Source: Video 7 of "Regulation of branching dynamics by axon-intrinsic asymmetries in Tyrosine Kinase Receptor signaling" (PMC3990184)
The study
The authors examine how axons of the dorsal cluster neurons (DCNs), which innervate the medulla of the optic lobe, acquire their branches during pupal development, and test what EGFR does in this, using genetics, cultured neurons and live imaging of brain explants.

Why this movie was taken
To follow the receptor in DCN axons in an intact developing brain rather than in isolated cultured neurons. The otherwise wild-type animals express, with ato-Gal4, a red membrane marker (CD8-RFP in the caption; the main text says td-Tomato) showing axon shape, and EGFR tagged with GFP (green) showing the receptor; overlap looks yellow. Eye-brain complexes were dissected at 45% of pupal development and held in agarose in culture medium. Single panel: deconvolved maximum projections showing three DCN axon terminals (upper, middle, lower), every 2 min for 3 h. Scale bar 10 µm. The rainbow bar labelled "Time" is a progress bar.

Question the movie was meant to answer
How do the axon terminals and their branches behave over time, and where is EGFR-GFP within them during that time?

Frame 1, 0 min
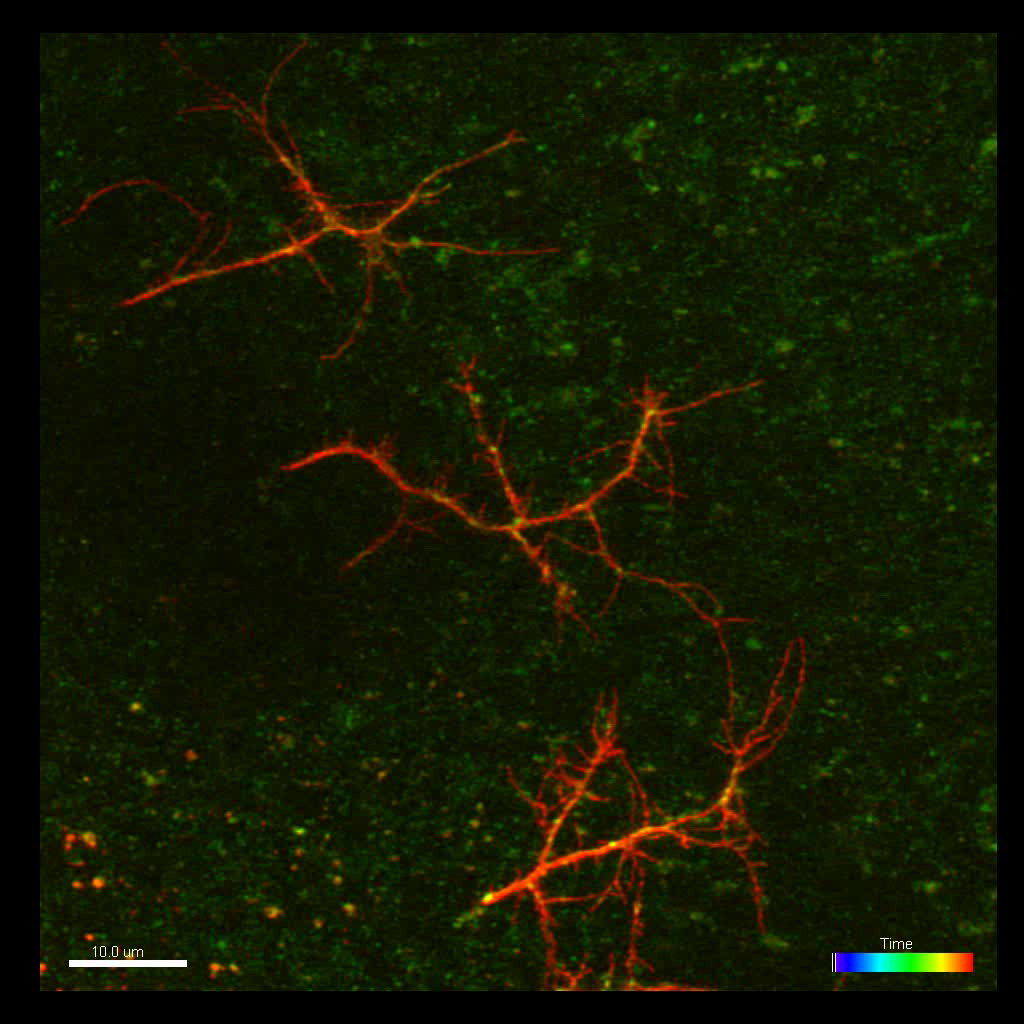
Dorsal cluster neurons send axons into the medulla, where each terminal builds its arbor largely by trial: actin-rich filopodia and young branches extend and retract, and a subset is stabilised, probably once microtubules enter. EGFR is a receptor tyrosine kinase that, in other cells, signals to the cytoskeleton through Ras/MAPK, PI3K and Rho-family GTPases and is moved through endosomes. Where the receptor sits could therefore bias which branches live, and this movie asks how its distribution relates to branch behaviour in intact tissue.

At 45% of pupal development the three terminals are already branched but look unsettled. The membrane marker shows thick main axons dividing into secondary branches that bristle with short filopodia, densest on the lower terminal, while the upper one carries fewer, longer, smooth processes. A thin process from the middle terminal reaches the lower one, and the lower terminal's main axon drops processes onto a fourth labelled axon at the edge of the field, though a projection cannot prove contact. EGFR-GFP is uneven: it is concentrated along main shafts and in spots at several branch points, such as the middle terminal's central fork, and is faint in most fine tips. Thick shafts also hold more membrane, so brightness alone is not enrichment. The spots may be vesicles or surface clusters. The speckle between axons is probably background, so only EGFR-GFP overlapping the membrane marker is informative. One frame cannot show which branches are growing or will last.

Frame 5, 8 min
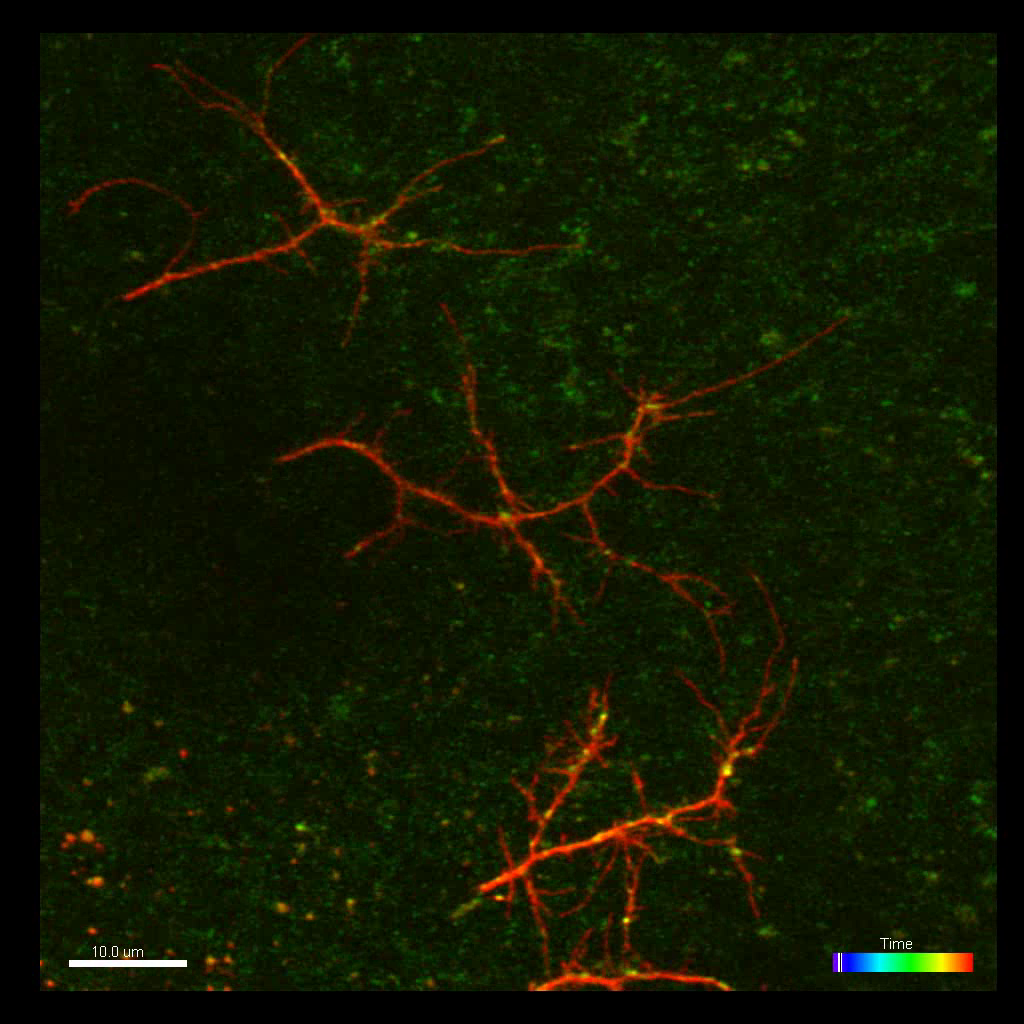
The terminals are remodelling their fine processes within minutes while their main axons keep their layout, as expected if actin-driven filopodia probe from a more stable, probably microtubule-supported shaft. The middle terminal's ascending branch sends out a thin process of about 5 µm, mostly in the last two minutes. Its outermost process lengthens, shortens and lengthens again, so growth is not one-way. The process that reached the lower terminal has pulled clear of it by about 4 min, so any contact was transient. The lower terminal's two long processes, which seemed to meet at their tips, separate, and one elongates.

EGFR-GFP also redistributes: bright spots on the lower terminal appear, fade or lie elsewhere from frame to frame, suggesting receptor traffic or clustering, though 2-min sampling cannot track individual spots. The middle terminal's central fork stays labelled, whereas the newly extended processes carry little detectable receptor. Visible enrichment at a tip is therefore not required for these extensions, but faint EGFR could be missed.

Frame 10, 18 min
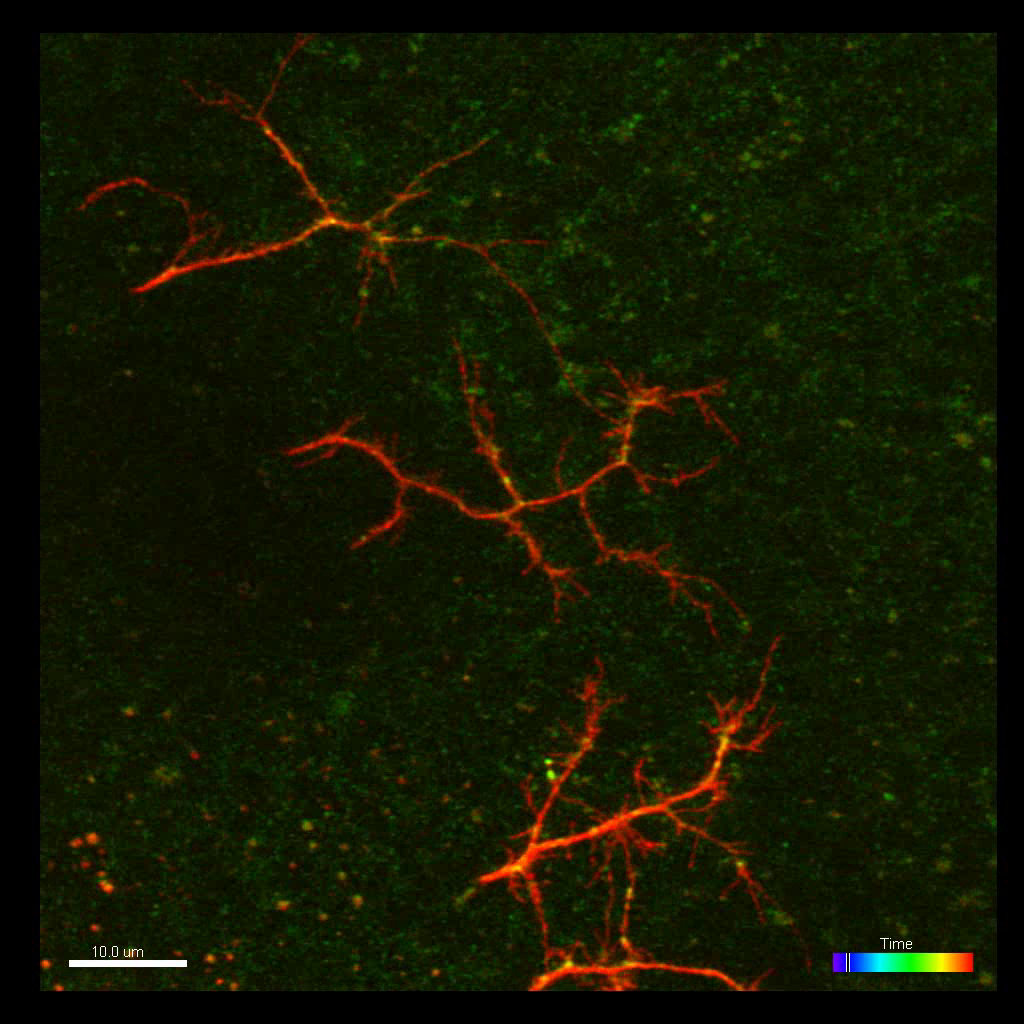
The terminals are trading branches: some processes grow while neighbours on the same axon collapse, so protrusion seems to be controlled locally. The upper terminal sprouts a side process from its outward-running branch by about 12 min, and it advances at roughly 2–3 µm/min to overlie the middle terminal's distal cluster by 18 min. That speed suits actin-driven filopodial growth. Contact remains unproven in projection. Meanwhile the middle terminal's outermost process shrinks from about 19 to 7 µm, leaving a forked, bristly stub. A lower-terminal process stretches to about 12 µm by 12 min, then has shortened sharply by 14 min.

EGFR-GFP stays mobile. The lower terminal's bright spots shift between branch and main shaft, and two intense puncta persist beside its ascending branch at 16–18 min, with too little membrane marker to assign them to a filopodium. The middle terminal's central fork has dimmed, so its enrichment is less lasting than I suggested. The upper terminal's new process shows no clear receptor enrichment.

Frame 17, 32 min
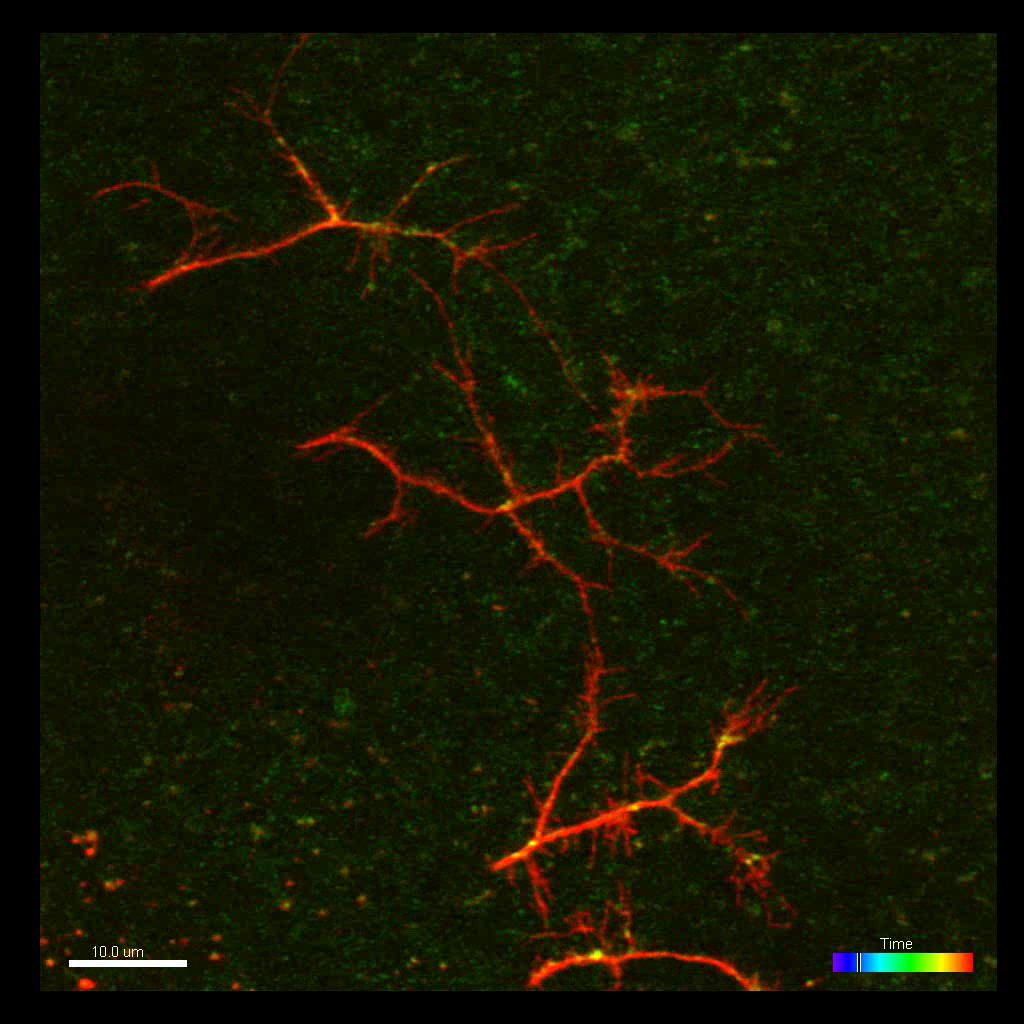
The terminals are sorting branches by persistence: most fine processes turn over, while a few last. The middle terminal's descending branch and the lower terminal's nearer ascending branch close a gap of about 5 µm by 20 min, and the link remains continuous at 32 min. It joins a different pair of branches from the brief apparent contact at the start and already outlasts it, perhaps through adhesion, though projection still cannot prove touch. The upper terminal's side process is likewise held against the middle terminal's distal cluster until about 28 min, then begins to pull back. The middle terminal's upward process gains roughly 9 µm between 24 and 30 min, when its tip reaches the upper terminal's short filopodia, and has already drawn back by 32 min.

Elsewhere, the lower terminal's other ascending branch loses its long leading process and forms a tuft of shorter ones, as if actin assembly had spread over several sites. EGFR-GFP recurs at the tuft's base from 22 to 32 min while the filopodia change. That base is thicker than the filopodia, so extra membrane could account for part of the signal, and whether receptor drives branching is unknown. The middle terminal's central fork brightens again, so its earlier dimming was a fluctuation. The two puncta beside the lower branch are gone; a spot on the branch at 22 min could be one of them, but sampling is too coarse to tell.

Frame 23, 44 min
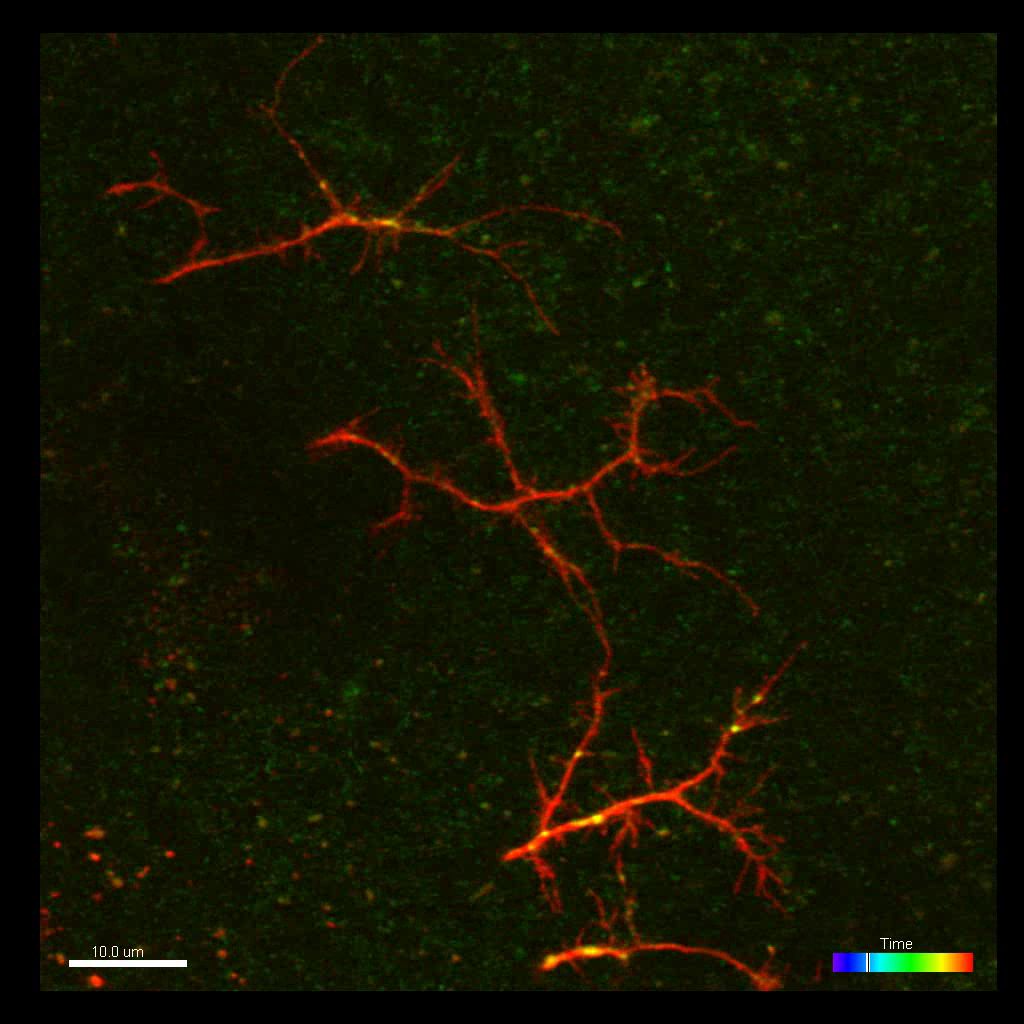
The terminals are resolving competing processes into fewer, dominant ones. On the lower terminal, the tuft thins after about 36 min, and by 44 min one process leads, reaching roughly 9 µm past the tuft's base. EGFR-GFP recurs at that base in most frames, and at 44 min a second punctum lies about 3 µm out along the leader. This fits enrichment accompanying the surviving process, but it could equally be traffic into a thicker branch.

The middle terminal's outer descending branch likewise trades its bristles for a single smooth process, without comparable receptor enrichment. The upper terminal extends one outer process by about 9 µm while the neighbouring one, which had reached the middle terminal's distal cluster, lets go and withdraws by about 7 µm. The two may compete for membrane or cytoskeletal components.

The middle terminal's upward process draws back about 4 µm by 36 min, so its earlier advance did not last; its end splits into several short processes, then projects a new thin one by 44 min. The link to the lower terminal persists but loses filopodia and shows two parallel strands, possibly fasciculation, although overlap in projection could look similar. The lower terminal's processes onto the fourth axon have meanwhile thinned from several to essentially one.

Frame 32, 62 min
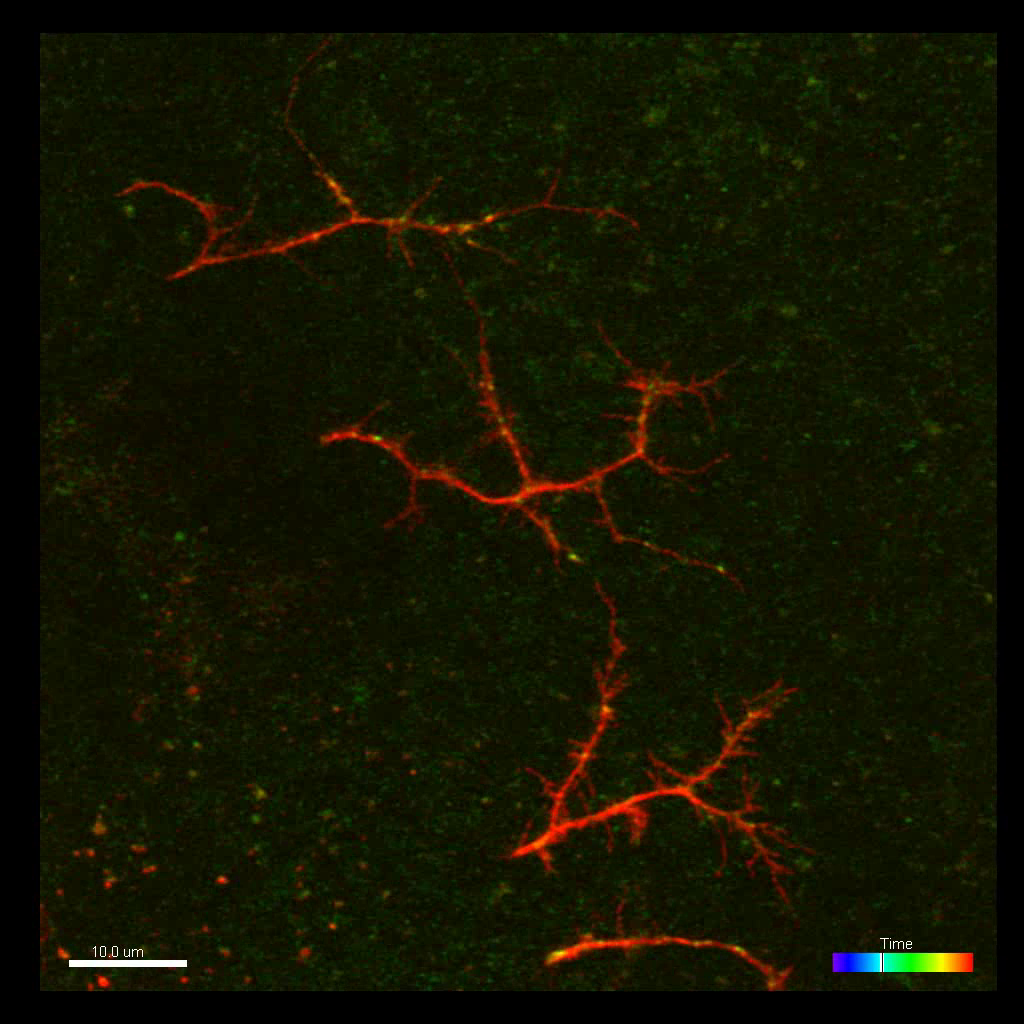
The terminals are losing branches that had looked stable. The link between the middle and lower terminals thins to one faint strand by 56–60 min and parts by 62 min, leaving a gap of about 3 µm. The lower side becomes bristly as the link thins, so its actin remains able to protrude. Whatever held the link, perhaps adhesion, was not permanent. On its other side, the lower terminal has also lost its last continuous process to the fourth axon by 54 min.

The leader on the lower terminal's other ascending branch also fails after 46 min, replaced by several shorter filopodia. My reading that one process had won was premature. EGFR-GFP at that branch's base stays bright until about 52–56 min, then fades as the filopodia multiply, so enrichment did not guarantee survival.

New contacts are just as brief. The middle terminal's upward process touches the upper terminal's lower outer process at 46 min in projection and is clear of it by 48. That outer process then shrinks from about 12 to 5 µm with receptor puncta along it. By 62 min another thin process seems to bridge the two terminals. EGFR-GFP has meanwhile built up along the upper terminal's shaft, to nearly three times its level in the proximal axon, while the shaft itself thickens only modestly. A punctum on the middle terminal's outer descending branch shifts about 2–3 µm outward without elongation, suggesting transport.

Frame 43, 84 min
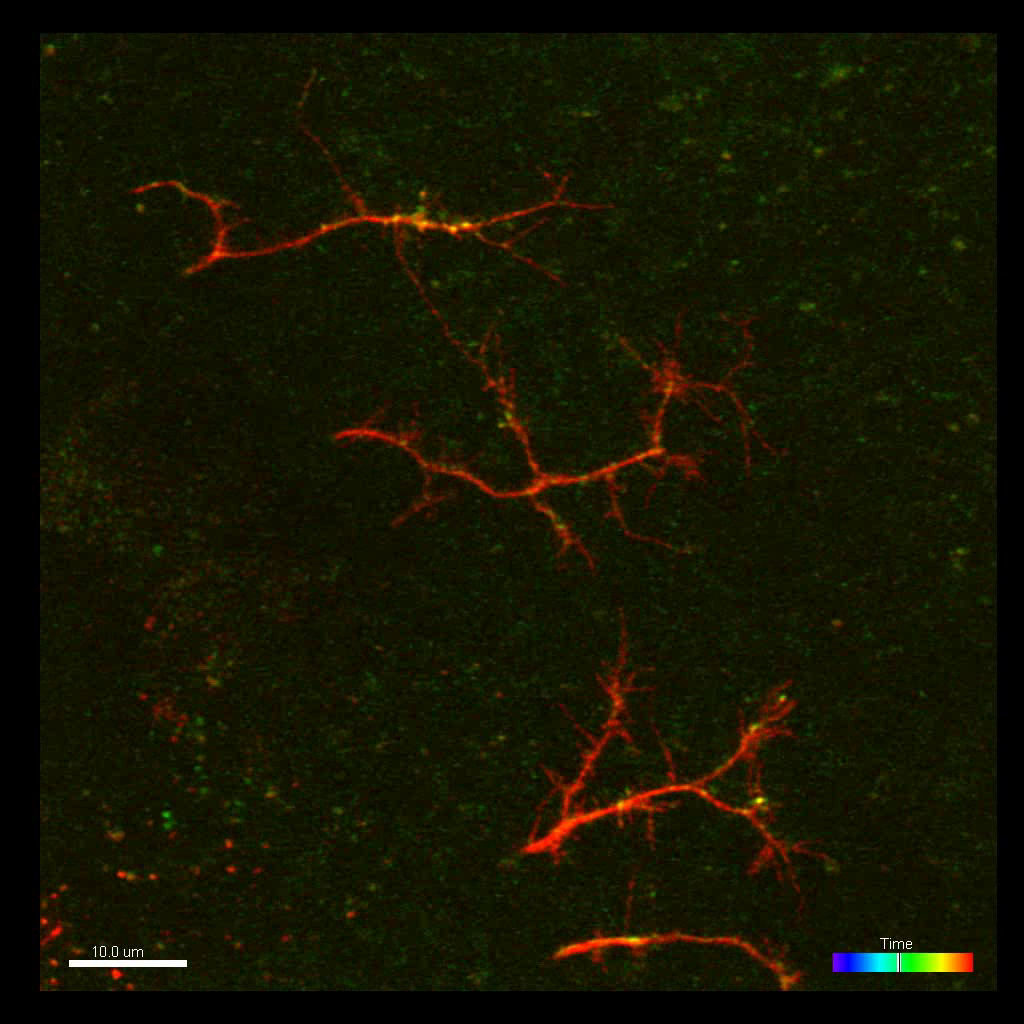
The terminals keep replacing fine processes around lasting shafts, and their contacts turn over too. The parted lower link does not re-form; its gap is now about 4 µm. The apparent bridge between the upper and middle terminals has gone by 64 min. By 70 min a thin process from the middle terminal's upward branch has climbed most of the space while short filopodia hang from the upper shaft, and by 72 min one strand spans the gap and is still there at 84. It is a different process from the 62-min bridge, and it seems to have been built largely from the middle side.

On the middle terminal, the distal cluster sends out a long forked process with little detectable EGFR-GFP, while a smooth process at the elbow below collapses into a bristly tuft. The outer descending process shortens by about 5 µm despite an EGFR-GFP punctum near its tip until about 70 min, so receptor there did not protect it.

EGFR-GFP remains concentrated along the upper terminal's shaft, about three times brighter than in the proximal axon. The shaft carries short filopodia, the upper end of the new bridge and a lengthening, forked neighbour. This fits receptor delivery to a region that is branching, but the shaft has also thickened, so part of the rise may be extra membrane or stored vesicles.

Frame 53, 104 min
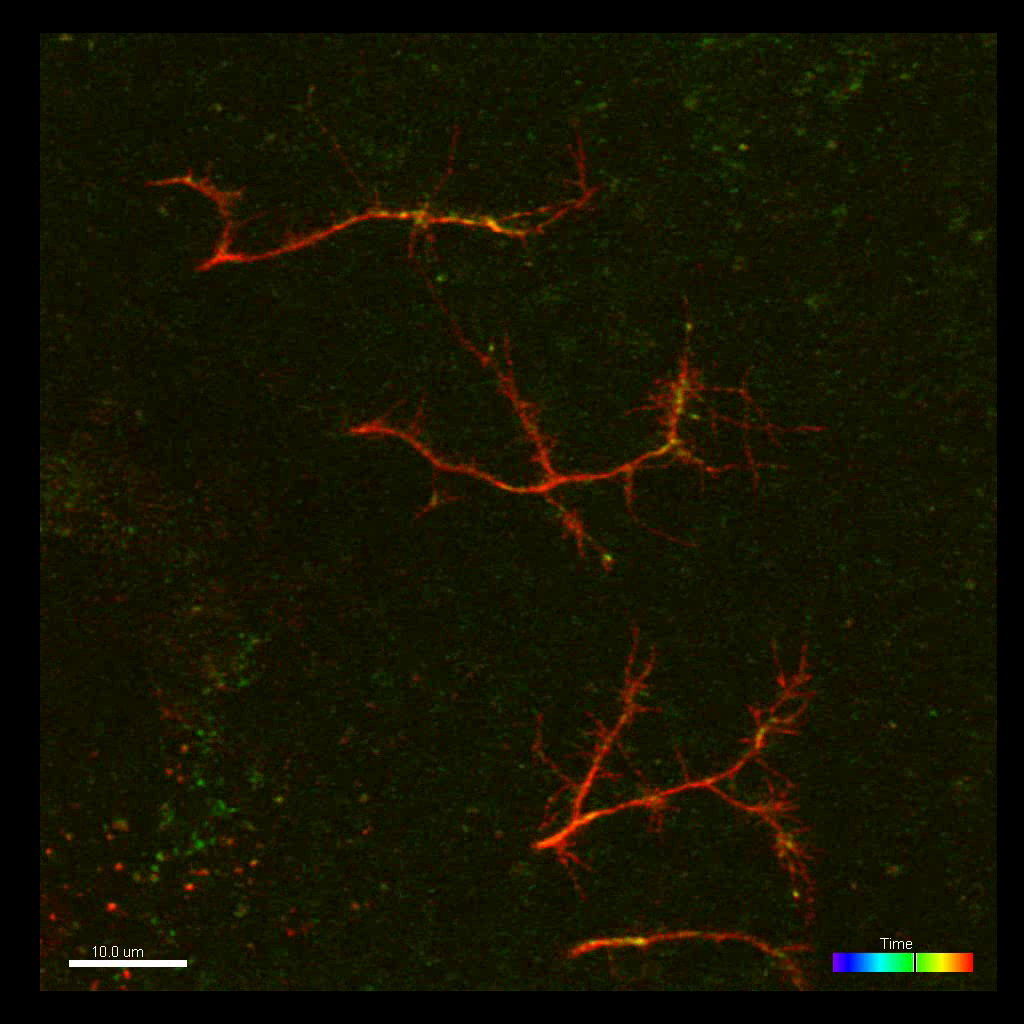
The terminals keep probing for partners, and most new processes again fail to last. At 94 min the lower terminal's ascending branch sends a thin process to within about 2 µm of the middle terminal's descending branch, but it has withdrawn by 96–98 min, so their lost link is not restored. Its neighbouring branch shoots out a long process at the same time, then shortens by about 5 µm within four minutes and ends as a fork. The upper bridge dims to near background around 98 min and is clear again along the same course by 104 min; it is so faint that a real break and a dip below detection look alike.

On the middle terminal's distal part, a dense crown of filopodia is already out by 92–96 min, and EGFR-GFP along the shaft beneath it roughly doubles between 84 and 104 min. Here receptor builds up under filopodia that were already present, so it does not look like the trigger for them.

On the middle descending branch, EGFR-GFP puncta brighten along the shaft until 98 min; then a spot sits at the tip at 100–104 min while the branch barely lengthens. This could be outward transport, and shows that receptor is not confined to branching zones. The upper terminal's receptor-rich shaft sprouts a new process of about 7–8 µm by 104 min, while a forked branch beyond it is lost.

